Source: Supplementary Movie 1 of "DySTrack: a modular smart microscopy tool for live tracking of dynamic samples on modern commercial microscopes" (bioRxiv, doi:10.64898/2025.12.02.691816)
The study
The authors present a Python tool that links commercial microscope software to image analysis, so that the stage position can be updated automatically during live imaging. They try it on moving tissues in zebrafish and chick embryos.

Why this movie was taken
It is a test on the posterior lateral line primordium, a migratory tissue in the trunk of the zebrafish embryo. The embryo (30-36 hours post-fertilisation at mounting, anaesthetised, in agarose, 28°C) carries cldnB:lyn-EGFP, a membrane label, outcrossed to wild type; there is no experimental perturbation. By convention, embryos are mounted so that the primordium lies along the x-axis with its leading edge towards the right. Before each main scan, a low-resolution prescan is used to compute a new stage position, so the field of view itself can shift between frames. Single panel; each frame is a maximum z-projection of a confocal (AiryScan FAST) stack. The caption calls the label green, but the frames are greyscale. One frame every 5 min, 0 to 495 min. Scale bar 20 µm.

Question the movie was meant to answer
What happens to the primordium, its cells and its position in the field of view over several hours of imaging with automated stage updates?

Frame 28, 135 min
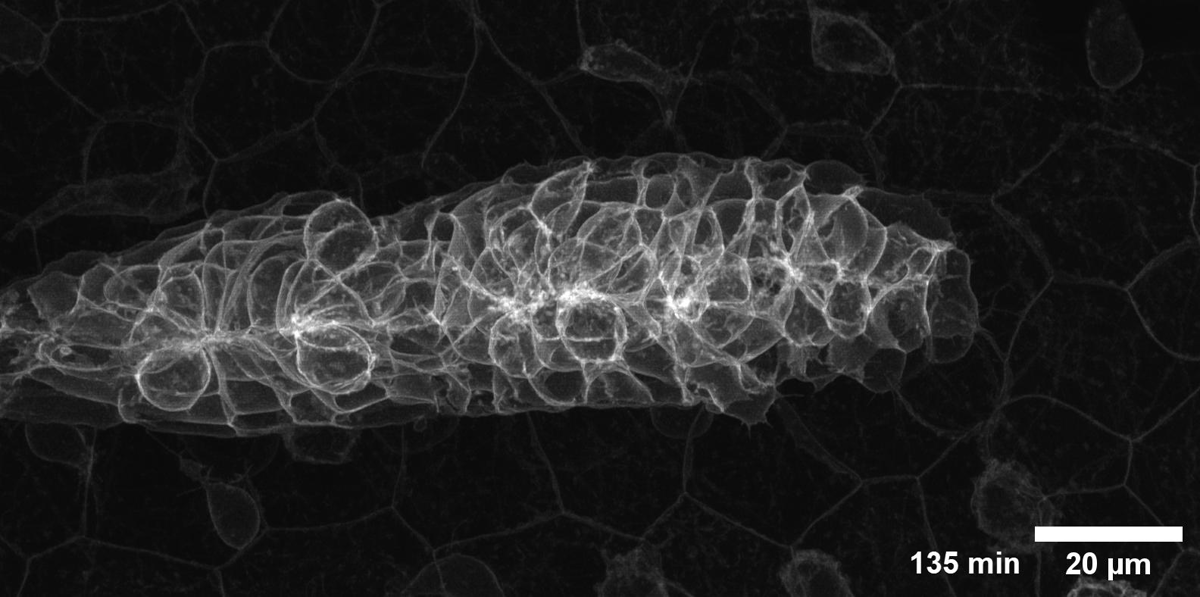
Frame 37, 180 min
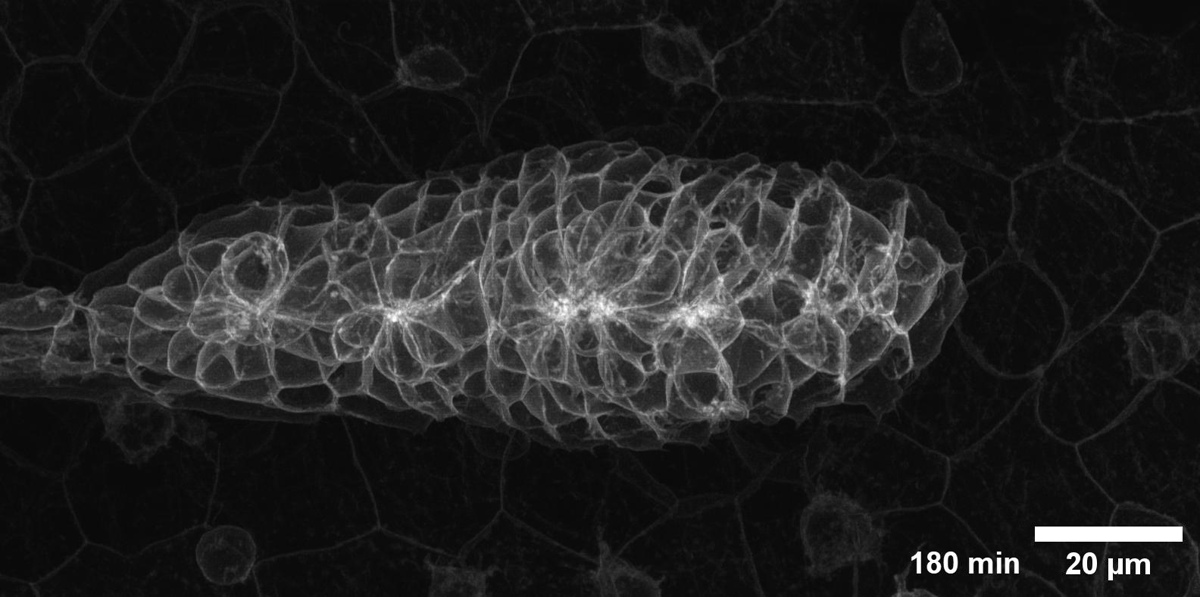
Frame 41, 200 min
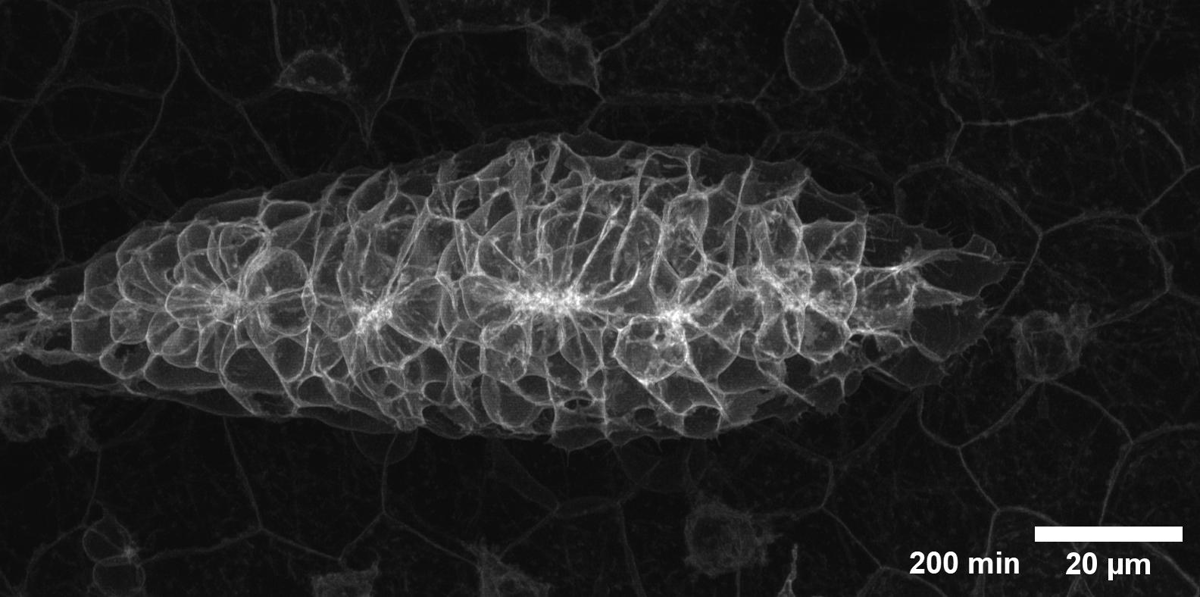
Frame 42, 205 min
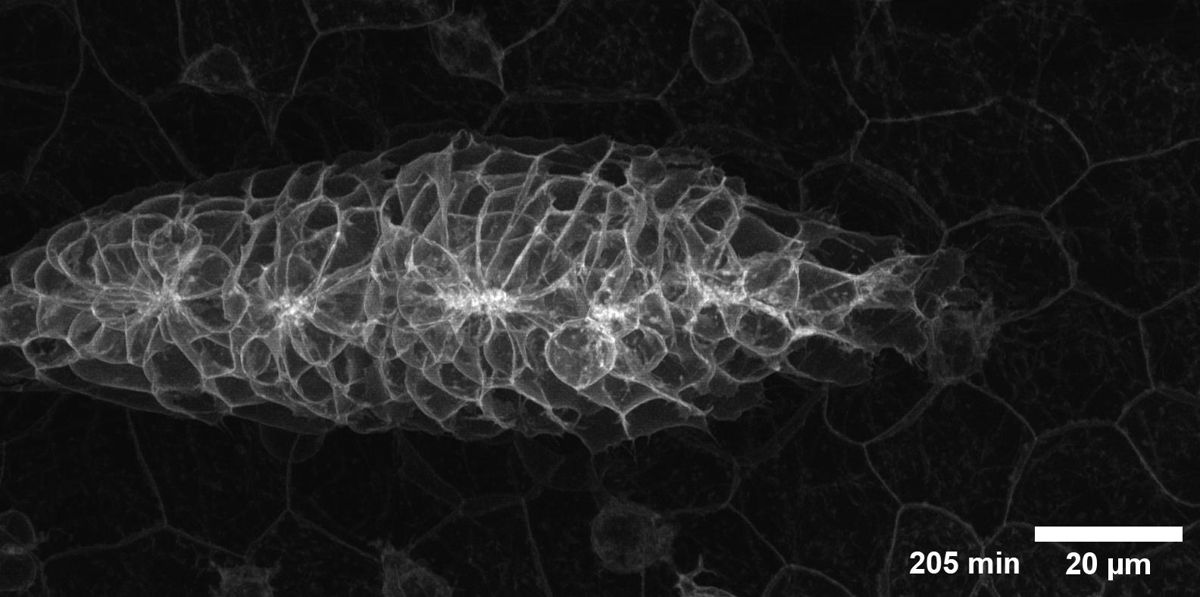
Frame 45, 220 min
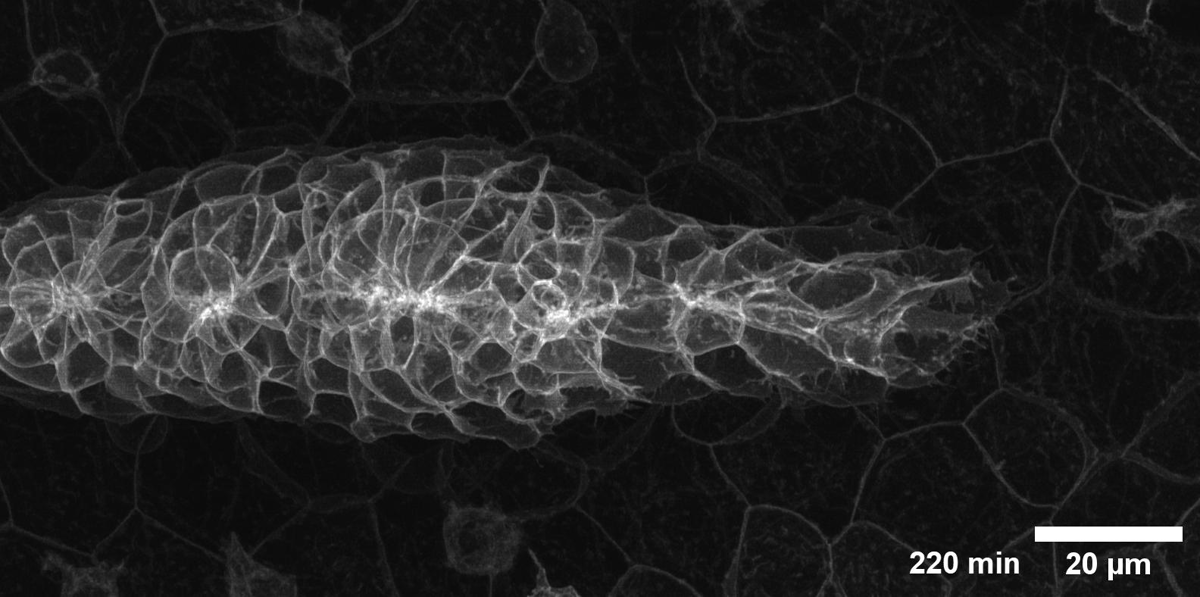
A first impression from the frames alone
Two established rosettes appear to merge, and their product then sheds a small apical convergence, in an unperturbed embryo. Seen: the middle and leading foci draw from about 8 to 5 µm apart while the front is slow. They become one granular midline streak by about 195-200 min, then mostly one compact focus by 235 min. A small convergence separates behind it by 250-260 min as the rear lags. Known from other work: slowing leaders fuses rosettes and slowing trailing cells splits them [PMC12190344]. Inference: ordinary fluctuations in leader and follower speed may cross the same threshold, so rosette identity is reversible before deposition. Projection can overlap foci that stay separate in depth.

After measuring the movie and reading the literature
Rosette centres briefly fuse in one normal embryo
In one unperturbed migrating zebrafish lateral line primordium, one of three neighbouring pairs of rosette centres drew together into a single band for a few frames, then the rear of the band spread out and a small centre appeared behind it, whose origin could not be settled.

Three things could not be tested: whether the fused band is one apical domain, whether the same cells take part throughout, and what causes it. There is one animal, shown only in projection. Two tests went against the first reader's account: the trailing centre does not trace to the rear focus, and closing does not simply follow a slow front.

The lateral line primordium carries several rosettes, cells whose apical ends meet at a bright midline spot. One of three neighbouring pairs fused. Its rear spot, A, was 16.9 µm from the front spot, B, at 75 min, 8.0 at 135 min and 5.6 at 190 min. Optical flow gives nearly the same path. Over 135-190 min this pair shortened by 28% and the pair ahead by 6%. A streak followed at 195-210 min, without a second peak in only two frames. Later pairs did not fuse, 0 of 2. Skin registration excludes stage motion.

The fusion was brief. A rear peak was back at 215 min, and the rear half became a dim fan behind a compact front star. A small centre appeared 14 µm behind at 250 min. Traced backward, it lies at or just behind the streak's rear edge, 8-12 µm from the main spot, whereas A was near 5 µm; control spots were off by about 2 µm. It may come from marginal or other cells, and rounded cells lie beside it.

The mechanical reading is only partly supported. A outran the tip during the approach, and the leading part shortened from 53 to 36 µm and then stretched to 62. Yet closing was faster when the tip was faster (r = -0.49), and related only weakly to the tip-minus-A speed (r = 0.26). Some speeds in my first version rested on wrongly entered offsets and are replaced.

The source paper uses the movie to show tracking; its text search and Figures 1 and 2 contain no report of the event. Movie 2 is too coarse. The nearest paper, PMC13405218, already states that fusion and splitting sometimes occur in control embryos as the primordium slows and speeds. The finding is therefore an example of known behaviour.

What may be left is one event: A had earlier left the front of the rosette behind, moving from 5.9 to 23.3 µm away, with flow in fair agreement, before joining the one ahead. I did not find such a partner change described. Stacks with a junction marker and tracked nuclei would show whether cells change rosette.

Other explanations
1. Projection overlap of two domains separate in depth: about 30%. For: only two frames (f42-43) lack a second peak and a rear peak returns at f44. Against: outlines radiate from the whole streak at f40-43. Cannot be tested without stacks.
2. The trailing centre is made of other or marginal cells, not rear focus A: about 60%. For: backward flow lands at or behind the streak's rear edge; points at -6 to 0 stay with the front focus. Against: flow is uncertain by about 2 µm and crosses rounded cells and a jump at f54-55.
3. Cell rounding or division drives the separation: about 20% as main cause. For: large rounded cells there at f50-54. Against: the rear half loosens from f44-47.
4. Stage, focus or splicing artefact: under 3%.
(2 and 3 concern the shedding only and may combine with the best explanation.)

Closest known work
PMC13405218 (Development 2026), opened, passages read (Fig. S1 not seen): slowed leaders fuse rosettes (10/10 heat-shocked), Fgf10 splits them (8/10), fused ones sometimes split again. Fusion and splitting were 'also sometimes observed in control embryos (Fig. S1C,D) in association with periodic slowing and speeding of the primordium'; in relatively mature trailing protoneuromasts in only 3/44. Same: fusion in an unperturbed embryo in the less mature, leading part. Differs: the passages read do not describe a centre leaving one rosette and joining the next.
PMC12190344 (its preprint), opened, passages read: perturbation results; 'control embryos' gave no match.
PMC10820872 (Mcf2lb), opened, passages read: abnormal rosettes in mutants; no wild-type fusion in those passages.
PMC5235355: abstract opening only.

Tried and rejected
Rejected: that the small trailing centre is rear focus A re-emerging; that closing simply follows a slow front. Withdrawn: rear-rosette speeds and tip-to-main distances from a check (hand-entered offsets, jumping reference). Unrestricted spot detection found too many junctions. The skin-frame kymograph was too compressed to read. Movie 2 was too coarse. Movies 3-5 were not opened (neuromast, chick). Not done: manual lineage tracking, because outlines overlap in projection.

